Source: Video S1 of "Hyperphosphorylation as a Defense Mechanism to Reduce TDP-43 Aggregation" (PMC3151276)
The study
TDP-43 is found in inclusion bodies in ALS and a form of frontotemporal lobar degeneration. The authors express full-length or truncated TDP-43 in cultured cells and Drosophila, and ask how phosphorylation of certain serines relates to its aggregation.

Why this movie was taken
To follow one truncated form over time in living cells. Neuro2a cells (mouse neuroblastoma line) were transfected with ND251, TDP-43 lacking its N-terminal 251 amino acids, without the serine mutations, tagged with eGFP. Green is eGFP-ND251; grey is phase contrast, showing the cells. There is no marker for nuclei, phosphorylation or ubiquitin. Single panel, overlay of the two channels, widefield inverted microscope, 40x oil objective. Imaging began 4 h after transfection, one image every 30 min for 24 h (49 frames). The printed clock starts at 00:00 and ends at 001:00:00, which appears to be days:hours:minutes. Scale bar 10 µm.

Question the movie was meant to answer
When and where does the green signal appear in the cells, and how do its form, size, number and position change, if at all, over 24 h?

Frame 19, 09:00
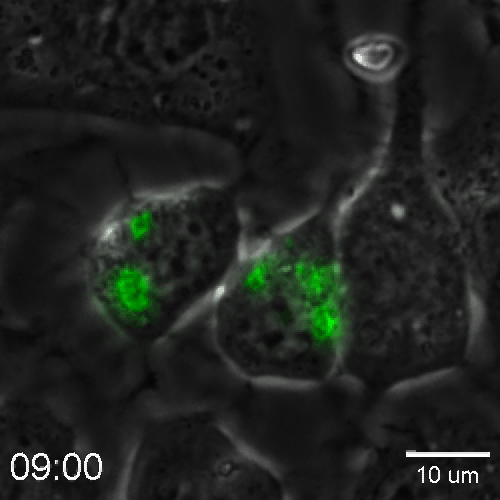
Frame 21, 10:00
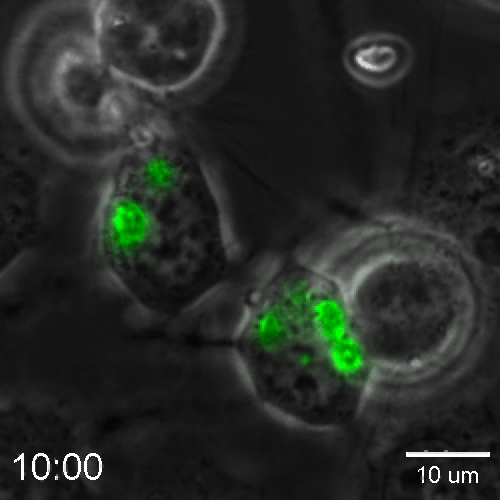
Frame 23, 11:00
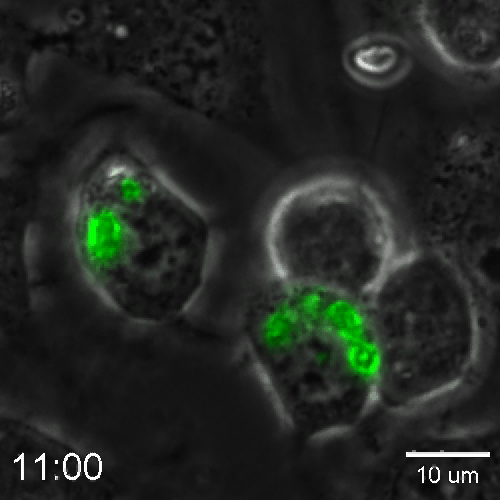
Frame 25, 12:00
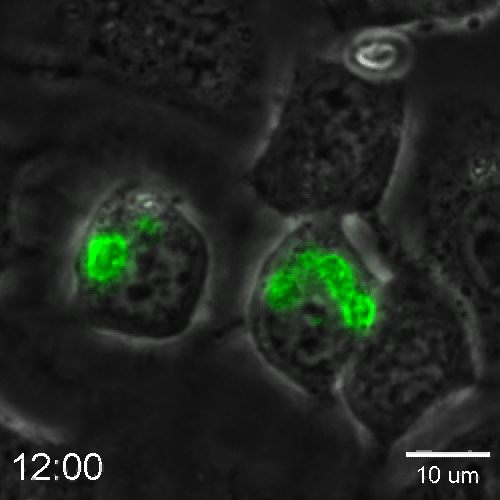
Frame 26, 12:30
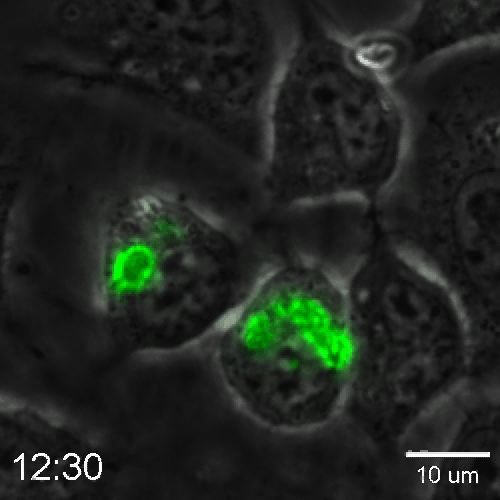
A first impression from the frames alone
Dim-centred shells recur in three cells, including one where the inclusions are probably nuclear. Seen: ring-like bodies appear in the left cell from about frame 17, in the right cell from frame 20, and among the nucleoli of the upper neighbour around frame 46. They vary in size but share a bright rim and dim centre. Established knowledge: the nucleus holds no membrane-bound organelles, so a trapped cytoplasmic organelle cannot easily explain a nuclear ring. In later work, RNA-binding-deficient TDP-43 forms nuclear spherical shells around a chaperone-rich core, and ND251 lacks RRM1 and most of RRM2. Inference: shell formation may be intrinsic to the fragment, perhaps around a chaperone-rich or eGFP-excluding core. Those reported shells used longer, RNA-free protein, so the comparison is only suggestive. Quenching in a dense core, or a nuclear ring wrapped around a nucleolus, are alternatives.

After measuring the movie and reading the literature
Hollow-looking protein clumps are probably a display effect
The green clumps look like hollow shells, but green brightness in this overlay rises and falls with the grey phase image, so the bright rims and dim centres are most likely phase contrast and cannot be read as missing protein.

The test that would decide this, the raw eGFP channel, does not exist in the public files, so the cause below is inferred.

TDP-43 fragments are known to make inclusions, and longer RNA-free TDP-43 makes real shells around a chaperone core. The first reader asked whether the short fragment ND251 does so too, in cytoplasm and nucleus, because green rings recur in three cells.

The rings are in the displayed pixels: 38 of 44 inclusion-frames in the left cell, 4 of 47 in the right (plus ringlets seen by eye), 5 of 16 in the upper neighbour and 0 of 4 in the lower-right neighbour. So the shape is not general to the fragment: it is mostly one body in one cell.

But displayed green is not fluorescence alone. Close to inclusions, at matched distance and with slow trends removed, excess green follows the phase image in 32 of 32 frames, and in all fits around inclusions in all four cells. Two synthetic additive overlays do so in 0 of 32; a synthetic overlay in which phase sets brightness and fluorescence sets saturation does so in 31 of 32. In all 47 ring cases red in the core is 5 or less, darker than nucleoli elsewhere. The likeliest reading is a filled, phase-dense body with a bright phase edge, tinted fully green (about 82%).

Several results temper this. The measured slopes do not match my simple model exactly (1.17 against 0.67 in the glow; 0.98 against 1.79 at the boundary). Core saturation is below shell in 3 of 47 ring cases. Three other tests did not separate the models, and some of their numbers alone look additive. Fluorescence within the cores is clipped out of reach, so a real dip is not excluded.

In the upper neighbour, green starts between dark nucleolus-like bodies and spares them. A nuclear position is plausible, but there is no nuclear marker. The paper places 95.9% of ND251 aggregates in the cytoplasm, and Fig 7B shows eGFP spots over DAPI, so a nuclear inclusion would be unremarkable. A nuclear shell is not shown.

The paper passages read describe no shells. Its confocal ND251 looks filled or lumpy; in Fig 2A it is ubiquitin that forms a rim. The nearest fragment study calls TDP-25 inclusions amorphous.

Conclusion: real pixels, unsupported reading. In this movie, green brightness should not be used for rim, core or intensity claims.

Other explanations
Real eGFP-poor core (intrinsic shell, chaperone core or trapped material), about 10%, possibly alongside the display effect. For: the left cell's ring lasts hours (38 of 44 inclusion-frames); fluorescence inside the cores is not recoverable. Against: confocal eGFP is not hollow; all 47 rings are also darker in the mean image, as phase would give, although a fluorescence ring would give this too.
Plain additive overlay with perfectly phase-black inclusions and a true fluorescence ring, about 4%. Against: additive controls follow phase in 0 of 32 frames, the movie in 32 of 32.
eGFP quenching or camera overflow in a dense core, about 3%. Against: the ring is present at f17, when peak green is about 141. Quenching itself is untested.
Nuclear ring wrapped round a nucleolus, about 1%. Against: the dark nucleolus-like bodies are separate, beside the ring and without green; no nuclear marker exists.

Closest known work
Nearest by fragment: PMC9171420 (opened, passages): GFP-TDP-25 (residues 220-414) inclusions in neurons are amorphous, gel-like and clearly demarcated. Same: GFP-tagged C-terminal fragment. Differs: neurons, cryo-electron tomography. No shell in the passages read.
Nearest by shape: PMC12688062 (opened, passages): RNA-binding-deficient TDP-43 forms shells with an Hsp70 core in yeast, measured by fluorescence profiles and Z-stacks. Same: impaired RNA binding, ring look. Differs: longer protein; here the ring is not established in fluorescence.
PMC3013128 (opened, passages): C-terminal fragments aggregate; nuclear aggregates checked with deconvolved Z-sections; no hollow bodies in passages read.
PMC8286096 (anisosomes): tried, not in the open collection. PMC11465050: not opened, abstract only, hollow-centred nuclear poly-PR condensates.
Left as new: nothing biological; only the caution about this movie's green intensity.

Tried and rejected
Texture correlation of excess green with phase: inconclusive, since the synthetic additive control also scored high, and correlation with red was 0.02 in the movie against 0.39 in the saturation model. Jump-continuity fit: biased by selecting pixels where red drops. Unmatched slope of red on excess green, -0.077, and flat red until excess green passes 80: taken alone these look additive; distance was not matched and bright phase edges surround inclusions. Texture size of the mean image inside against outside the right cell's inclusion, 4.5-6.2 against 3.6-3.9: similar but larger inside, not decisive. Undetrended distance-matched slope: kept, but weaker, with 5 of 32 frames not above 0.2. Clipping as the cause: rejected, rings exist well below 255.

